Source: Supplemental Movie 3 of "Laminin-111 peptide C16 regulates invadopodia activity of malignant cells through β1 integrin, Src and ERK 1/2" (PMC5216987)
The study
The authors treat human oral squamous carcinoma (CAL27) and fibrosarcoma (HT1080) cells with C16, a peptide from the laminin γ1 chain, and study invadopodia, actin-rich protrusions that digest extracellular matrix. They test which receptors and signalling pathways are involved.

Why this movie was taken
It tests the role of β1 integrin. Living CAL27 cells on red Alexa 568-labelled gelatin are all treated with C16 (100 µg/ml). Top row: cells carrying a negative control miRNA plasmid. Bottom row: cells carrying a β1 integrin miRNA plasmid for knockdown. Left column: overlay of cells (green, EmGFP from the plasmid) and gelatin (red). Right column: gelatin alone; loss of red fluorescence, seen as dark areas, is read as digested gelatin. Confocal time-lapse; the methods give one image every 15 min for at least 12 h, with at least ten Z sections per time point. A clock is printed in the top row. Scale not stated.

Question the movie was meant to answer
Does the gelatin under C16-treated cells change over time, and does this differ between control and β1 integrin knockdown cells?

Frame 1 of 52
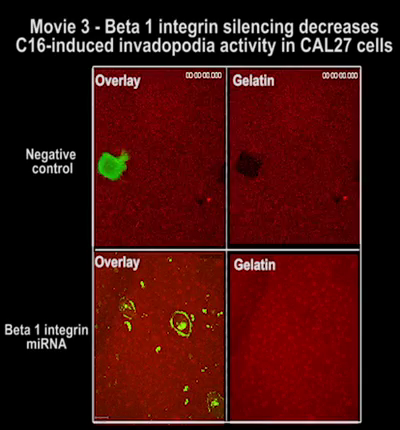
CAL27 carcinoma cells sit on a thin layer of fluorescent gelatin, which they can digest with invadopodia: actin-rich protrusions on the underside that, in other tumour cells, deliver proteases such as MT1-MMP to the matrix. β1 integrin pairs with various α subunits to bind matrix and signal to actin through kinases such as Src and FAK. The experiment asks whether cells need it to turn the C16 signal into digestion, comparing control and knockdown cells that all receive the peptide.

At clock zero, the control cell is compact and roundish, filled with EmGFP, and extends only a short lobe to one side, so it has hardly spread. The gelatin beneath its main body is already dim, in a patch close to the cell's own outline and as low as about a third of the surrounding level. It may have digested matrix before recording began, but a footprint this broad could also come from gelatin pushed aside or signal blocked by a thick, rounded cell; a patch that persists after the cell moves off would argue against blocking. Small dark spots elsewhere also predate the recording.

In the knockdown field, EmGFP marks a few cells as rims with brighter interiors, plus scattered small bodies, possibly debris or fragments. Their gelatin has no clear holes. The two fields therefore start unequal, so change from here matters more than darkness itself.

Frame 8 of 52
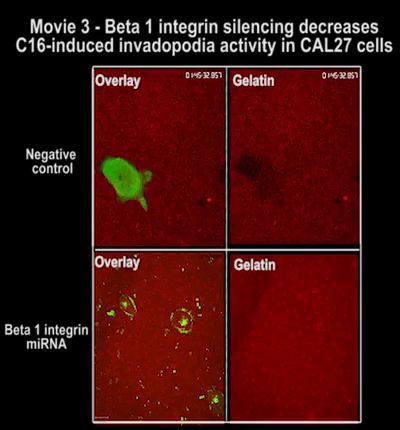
Over 1 h 45 min the control cell repolarises and spreads, about doubling its footprint. It withdraws its first lobe within about half an hour, then by 45 min to one hour pushes out a new one on a different side, and the body elongates behind it. Actin assembly at the new front, with contraction elsewhere, probably drives this. At 1 h 30 min a bright process from a second EmGFP cell reaches in close to its flank, then is gone by 1 h 45 min, so a neighbour is already probing nearby.

A faint second zone of gelatin loss now extends beneath the advancing body, while the darkest patch stays where the cell began. That fits matrix altered early plus fresh contact, but the new zone still lies under the cell, so blocking or displacement remains possible. The slight dimming under the first lobe vanishes once that lobe withdraws, so brief contact leaves no lasting mark there. The core of the original patch also lightens, from about 0.4 to 0.5 of the surrounding level. Digested gelatin should not recover, so some of the early dimming may have come from a rounder, thicker cell.

The knockdown cells hold their positions with thinner, dimmer rims, and their gelatin shows no holes. Their row appears unchanged at first, then switches in one step, so its pace cannot be read from the control clock.

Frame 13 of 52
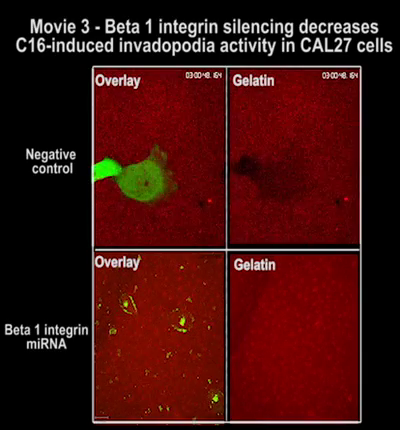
The control cell keeps migrating away from its starting patch, and the brighter second EmGFP cell that probed earlier returns and moves in behind it. It is back in view at about 2 h and touches the first cell by 2 h 15 min. The first cell then rounds its body and fans thin, ragged protrusions out on the side away from the contact. Contact may reinforce that polarity, as in contact inhibition of locomotion, but the cell was already protruding that way. Its weaker EmGFP signal probably reflects flattening.

The faint zone of gelatin loss widens with the first cell's footprint, consistent with digestion at new contacts but still also with blocking or displacement. The original patch stays and darkens again, yet the newcomer now covers much of it, so this is not a clean test of persistence. The second cell may be adding to the loss or simply masking signal.

The knockdown row changes in one more step, leaving rims more broken and fewer small bodies; its gelatin still has no holes.

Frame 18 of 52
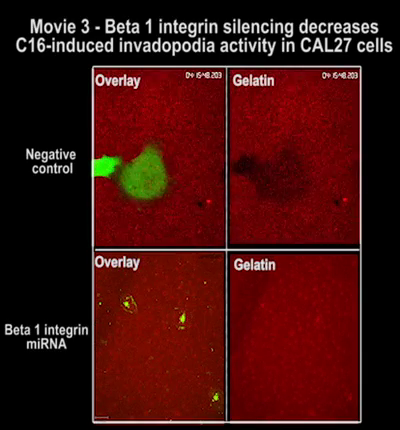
The control cell stops advancing and reshapes in place, while the gelatin loss beneath it deepens. Its ragged fan of protrusions mostly withdraws, leaving one tapered lobe by about 3 h 30 min, probably as actin assembly concentrates at a single front. The second cell pushes against it at 3 h 15 min, pulls back until about 4 h, then reaches out again, so their contact is intermittent.

The zone under the first cell darkens with little further travel, as expected if digestion accumulates during longer contact. It also seems to extend slightly beyond the body where protrusions have withdrawn, and the gap between the cells stays dim. Both favour lasting matrix loss over simple blocking, although faint, thin cell margins could still cover these places, and displacement remains possible.

The knockdown cells change in a single step, with one losing most of its rim and many small bodies disappearing, then stay the same. Their gelatin still shows no holes.

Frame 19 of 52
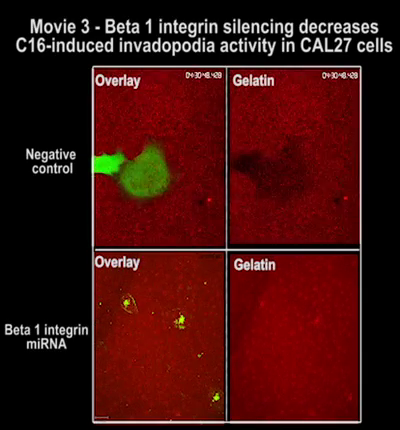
The second control cell renews contact with the first, crossing most of the narrow gap within 15 minutes. Its leading edge broadens and sends a fainter, thin lobe along the neighbour's flank, probably a sheet of newly assembled actin. The first cell neither retracts nor moves off; it keeps its tapered lobe, so this touch triggers no obvious repulsion so far.

The darkest gelatin spreads forward with the second cell's front, while the zone beneath the first cell hardly changes. Digestion at fresh contacts could contribute, but loss that tracks a bright, probably thick cell this quickly could also be blocking or displacement. The re-covered gap no longer serves as a test of persistence.

The knockdown row steps again: the middle cell changes from compact to an irregular cluster with small bodies beside it, and its EmGFP covers more ground. That could be blebbing or fragmenting, but also new protrusions around a rounded body, so EmGFP alone does not show whether the cells are unhealthy. Their gelatin still has no holes.

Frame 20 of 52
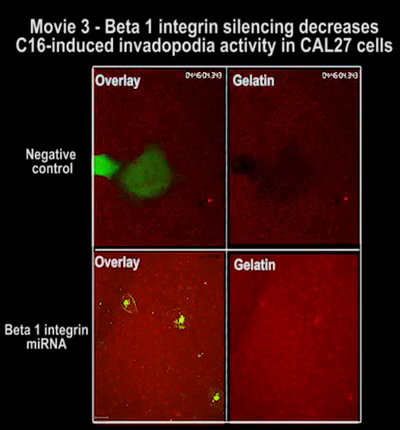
The second control cell lets go of its neighbour within 15 minutes of spreading against it. Its broad front and the thin lobe along the first cell's flank collapse to a blunt point, reopening the gap. Rapid withdrawal after touch fits contact inhibition of locomotion, probably through local loss of Rac-driven actin assembly and a rise in contraction, though this cell has also cycled in and out before. The first cell keeps its tapered lobe and barely moves, apart from a slight retreat of its facing edge.

Gelatin and EmGFP both dim across the whole control field, so a focus or illumination change, not digestion, explains the general darkening. Relative to its surroundings, the darkest gelatin shrinks back with the withdrawing front, so some of its previous spread was probably blocking or displacement. The gap itself still looks dim, consistent with some lasting loss, but contrast is now weaker.

The knockdown cells are unchanged, and their gelatin shows no holes.

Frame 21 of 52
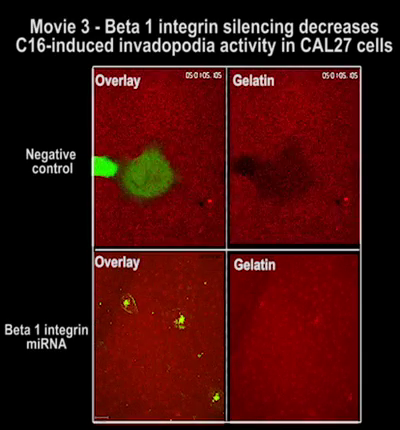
The second control cell finishes its withdrawal and pauses: the blunt point that reached toward its neighbour rounds off, leaving a smooth front and a narrow gap. Contraction of cortical actomyosin without new protrusion would produce this shape. The first cell stays put with its tapered lobe, perhaps slightly shorter, so the lost contact has not sent it migrating away.

Gelatin and EmGFP brighten together across the control field, confirming that the previous dimming was a focus or illumination change. With contrast back, the loss beneath the first cell is still there and runs through the gap to the darkest patch under the second cell. Persistence in the gap favours matrix removal, though a thin, faint cell margin could still lie there. Most of the loss remains under the cells, so blocking and displacement are not excluded, and no new digestion can be claimed from this interval.

The knockdown cells are unchanged, and their gelatin shows no holes.

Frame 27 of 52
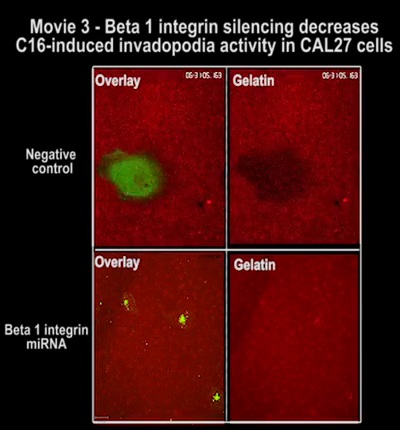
The first control cell reverses polarity and moves back toward its starting patch after its neighbour leaves. Between 5 h and 5 h 15 min the second cell departs from view, and a thin lobe from the first cell already occupies part of the vacated space. Over the next hour its body follows and its old tapered lobe shortens. Release from contact may have freed Rac-driven actin assembly on that side. By 6 h 30 min its edge is irregular, probably ruffling, and its footprint has shrunk slightly. Several EmGFP-free spots are distinct in the cytoplasm from about 5 h 30 min, mostly toward the rear of the returning body, and are probably vacuoles or vesicles.

The darkest gelatin lightens as soon as the second cell goes, from about 0.4 to 0.6 of the surrounding level, so much of that extra darkness was masking or displacement. A dim patch remains there, but beneath the returning thin lobe. A narrow dim fringe behind the retreating body better supports lasting loss, although thin, faint membrane could still cover it.

The knockdown cells lose more rim and nearby small bodies in steps, perhaps as rounded cells flatten or deteriorate and loose debris clears; their gelatin shows no holes.

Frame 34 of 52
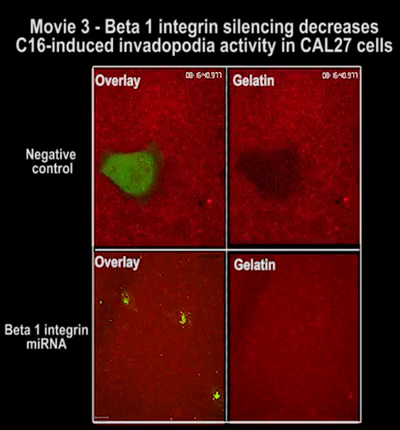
The control cell stops its return and reshapes over its starting patch. Its ruffled lobe thins out by about 7 h, and by 7 h 31 min the cell body has filled toward that side. The cell ends as a wedge with a tapered tip and a nearly straight edge, probably held taut by cortical actomyosin between adhesions. From about 7 h 30 min it also pushes out a thin lobe on the opposite side, so polarity is being contested again. Small EmGFP-free spots in the cytoplasm stay visible, numerous between 7 h 31 min and 8 h, and are probably vesicles or vacuoles; whether they hold ingested gelatin is unknown.

The darkest gelatin follows this new outline, but the ground vacated behind the body does not fully recover. It brightens from about two-thirds of the undisturbed level to about 0.8 once EmGFP has gone from it, whereas equally close gelatin that the cell never covered reads about 1.0. Part of the dimming was therefore reversible, from masking or displacement, and part outlasts the cell. Digestion is the simplest reading of that lasting part, although membrane too thin to detect or gelatin left displaced could add to it.

The knockdown cells change in one step, becoming dimmer and less compact; their gelatin shows no holes.

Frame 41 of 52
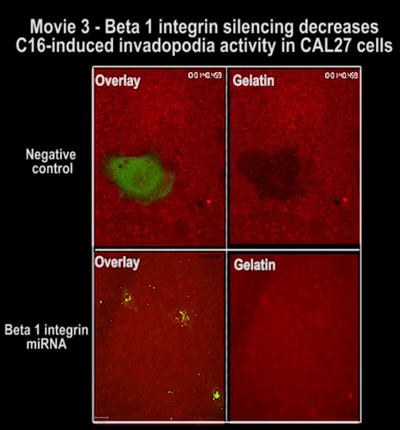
The control cell resolves its contested polarity by building a new front. The thin lobe on the side opposite its tapered tip gives way, and by about 9 h 15 min a ragged protrusion emerges farther along that same side, broadening by 10 h into a curved, thin sheet. Renewed Rac-driven, branched actin assembly probably pushes it out. Meanwhile the tapered tip blunts into a broader, thin margin, so the cell has spread at both ends more than it has migrated. One EmGFP-free spot near the blunted end becomes distinct by 9 h 15 min and persists, probably a vacuole or macropinosome, and the rounder, dimmer central region is probably the nucleus.

The darkest gelatin stays under the thick body. The new sheet spreads over ground the cell had occupied and left hours earlier, where gelatin was still dim at about 0.8 of the undisturbed level, and it falls to about 0.75 as the sheet arrives. The starting dimness is thus left over from the earlier visit. The further drop could be digestion resuming or masking by the thin sheet.

The middle knockdown cell loosens in steps: its bright core breaks into specks while fainter EmGFP reaches farther out, which may be flattening as much as decline. Its gelatin shows no holes.

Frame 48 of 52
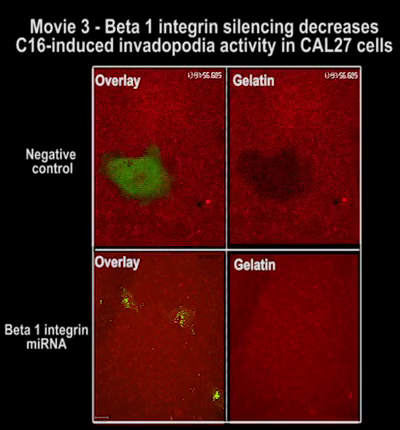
The control cell adds a second front without leaving its place. Its curved, thin sheet draws in a little over the first half hour, then re-spreads by 10 h 46 min and stays as a broad, thin margin. At that time a narrow lobe stands up from the end of the nearly straight edge, is tallest at about 11 h, and then shortens into a blunter stub. Actin assembly has probably been strengthened at one small site, with adhesions too weak or short-lived to pull the body along. Several EmGFP-free spots now lie near the straight edge, so vesicles or vacuoles appear to be moving or forming there.

The gelatin beneath the sheet keeps dimming, from about 0.75 to 0.71 of the undisturbed level, although EmGFP there is no brighter. This favours ongoing digestion at held contacts over thickness-dependent masking, but the change is small and the thin margin still covers the area. The new lobe's tip has little matching loss, as expected for brief contact or thin cytoplasm.

The middle knockdown cell broadens into an irregular, speckled body with a thin extension, and its neighbour keeps a short tail. Both look more like flattening cells than shrinking ones, yet their gelatin still shows no holes.

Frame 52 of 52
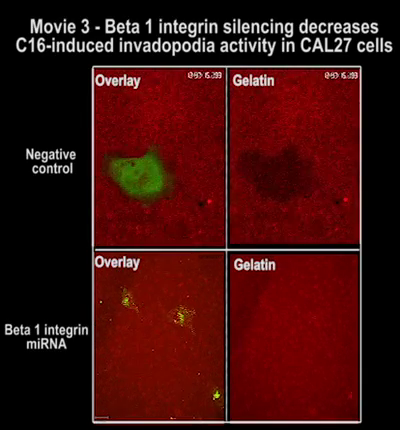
The control cell settles during the last hour, holding its position and its short lobe, with only slight narrowing of that lobe. Adhesion and cortical tension are probably near balance. Its thin margin at the blunted end, away from the lobe, loses some EmGFP as the bright body draws inward, and the EmGFP-free spots near the straight edge rearrange, with one larger spot now distinct, perhaps a vacuole or macropinosome.

Gelatin under that fading margin stays dim but lightens very slightly, while the lobe's gelatin hardly changes. The clearest further dimming lies under the thin margin left by the earlier sheet, from about 0.74 to 0.68 of the undisturbed level at steady EmGFP. A thicker cell cannot explain that, so slow digestion fits best, though displacement could contribute. No separate invadopodia-sized holes resolve within the patch.

The knockdown cells shift only slightly, the middle one remaining broad and speckled. Its gelatin ends without clear holes and reads a few percent brighter beneath the cell than around it, perhaps from EmGFP spill-over, which could hide shallow loss. The contrast between rows fits a need for β1 integrin in C16-driven digestion, but weaker spreading, unknown cell health, unequal imaging and unequal starting fields could also explain it.

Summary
Invadopodia are thought to digest matrix where tumour cells hold contact with it, with β1 integrin linking matrix binding to actin and protease delivery; in breast and prostate cancer cells, activating β1 raises invadopodial proteolysis (PMC7926356). Over nearly 13 h, the control CAL27 cell starts compact, spreads, and repeatedly changes fronts. It leaves its starting patch from about 1 h, is probed by a second cell at 1 h 30 min and touched from about 2 h 15 min, and reverses after that neighbour leaves by about 5 h 15 min. It then reshapes over its old ground, extending a thin sheet from about 9 h 15 min and a short lobe by 10 h 46 min.

The gelatin beneath it is already dim at the start. The dim area grows nearly fivefold by 5 h as the cell spreads, then stays about that size. Some dimming is reversible and moves with the cells; some outlasts them, as digestion would.

The knockdown cells stay in place and lose their rims; the middle one later broadens into a speckled, flatter body. Their gelatin develops no clear holes. Their images change in steps, so their true pace is unknown.

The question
Yes for change, less surely for its cause. Control gelatin goes from one cell-sized dim patch (frame 1) to a wider zone (frames 18 and 21) that persists to frame 52. Knockdown gelatin shows no clear holes in any of these frames.

Three observations favour digestion. The dim area grows by a third between frames 13 and 18 while the first cell's footprint is steady. Ground vacated by the cell stays near 0.8 of the undisturbed level (frames 32 to 35), while never-covered gelatin equally close reads about 1.0. Gelatin under the late thin margin dims further at steady EmGFP (frames 48 to 52). Against this, gelatin under the second cell lightened when it left (frames 21 to 22), so blocking or displacement contributes. Undetectably thin membrane may remain, and no separate invadopodia-sized holes resolve.

The difference fits a β1 integrin requirement, but unequal starting fields and imaging, few cells and weaker spreading leave the cause open. Gelatin reads slightly brighter under the middle knockdown cell, as also under the U0126- and C16SX-treated cells measured in the study's other movies, so blocking is not universal and shallow loss could be hidden.

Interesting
Contact may steer the control cells. The second cell withdraws within 15 minutes of spreading on its neighbour (frames 19 to 20), and the first moves back once space opens. This could be contact inhibition of locomotion; my confidence is low to moderate, since both cells also change direction unprompted. Score many collisions against free cells, with a Rac reporter.

EmGFP-free spots come and go in the control cell, distinct from about 5 h 30 min at its rear and near its straight edge late on. They could be macropinosomes, perhaps carrying gelatin fragments, or stress vacuoles. The spots are fairly certain, their identity is not. Add labelled dextran, quenched fluorescent gelatin and a lysosome marker.

Knockdown cells lose rims and look speckled, but that need not mean dying: the middle cell's footprint grows by about 40% from frame 36 to 52, and a digesting C16-treated cell in the study's first movie also begins as a speckled ring. Delayed spreading through weak adhesion is as likely as anoikis. Use caspase and membrane dyes, rescue with miRNA-resistant β1, and measure digestion in viable, spread cells, after removing the cells to avoid masking.

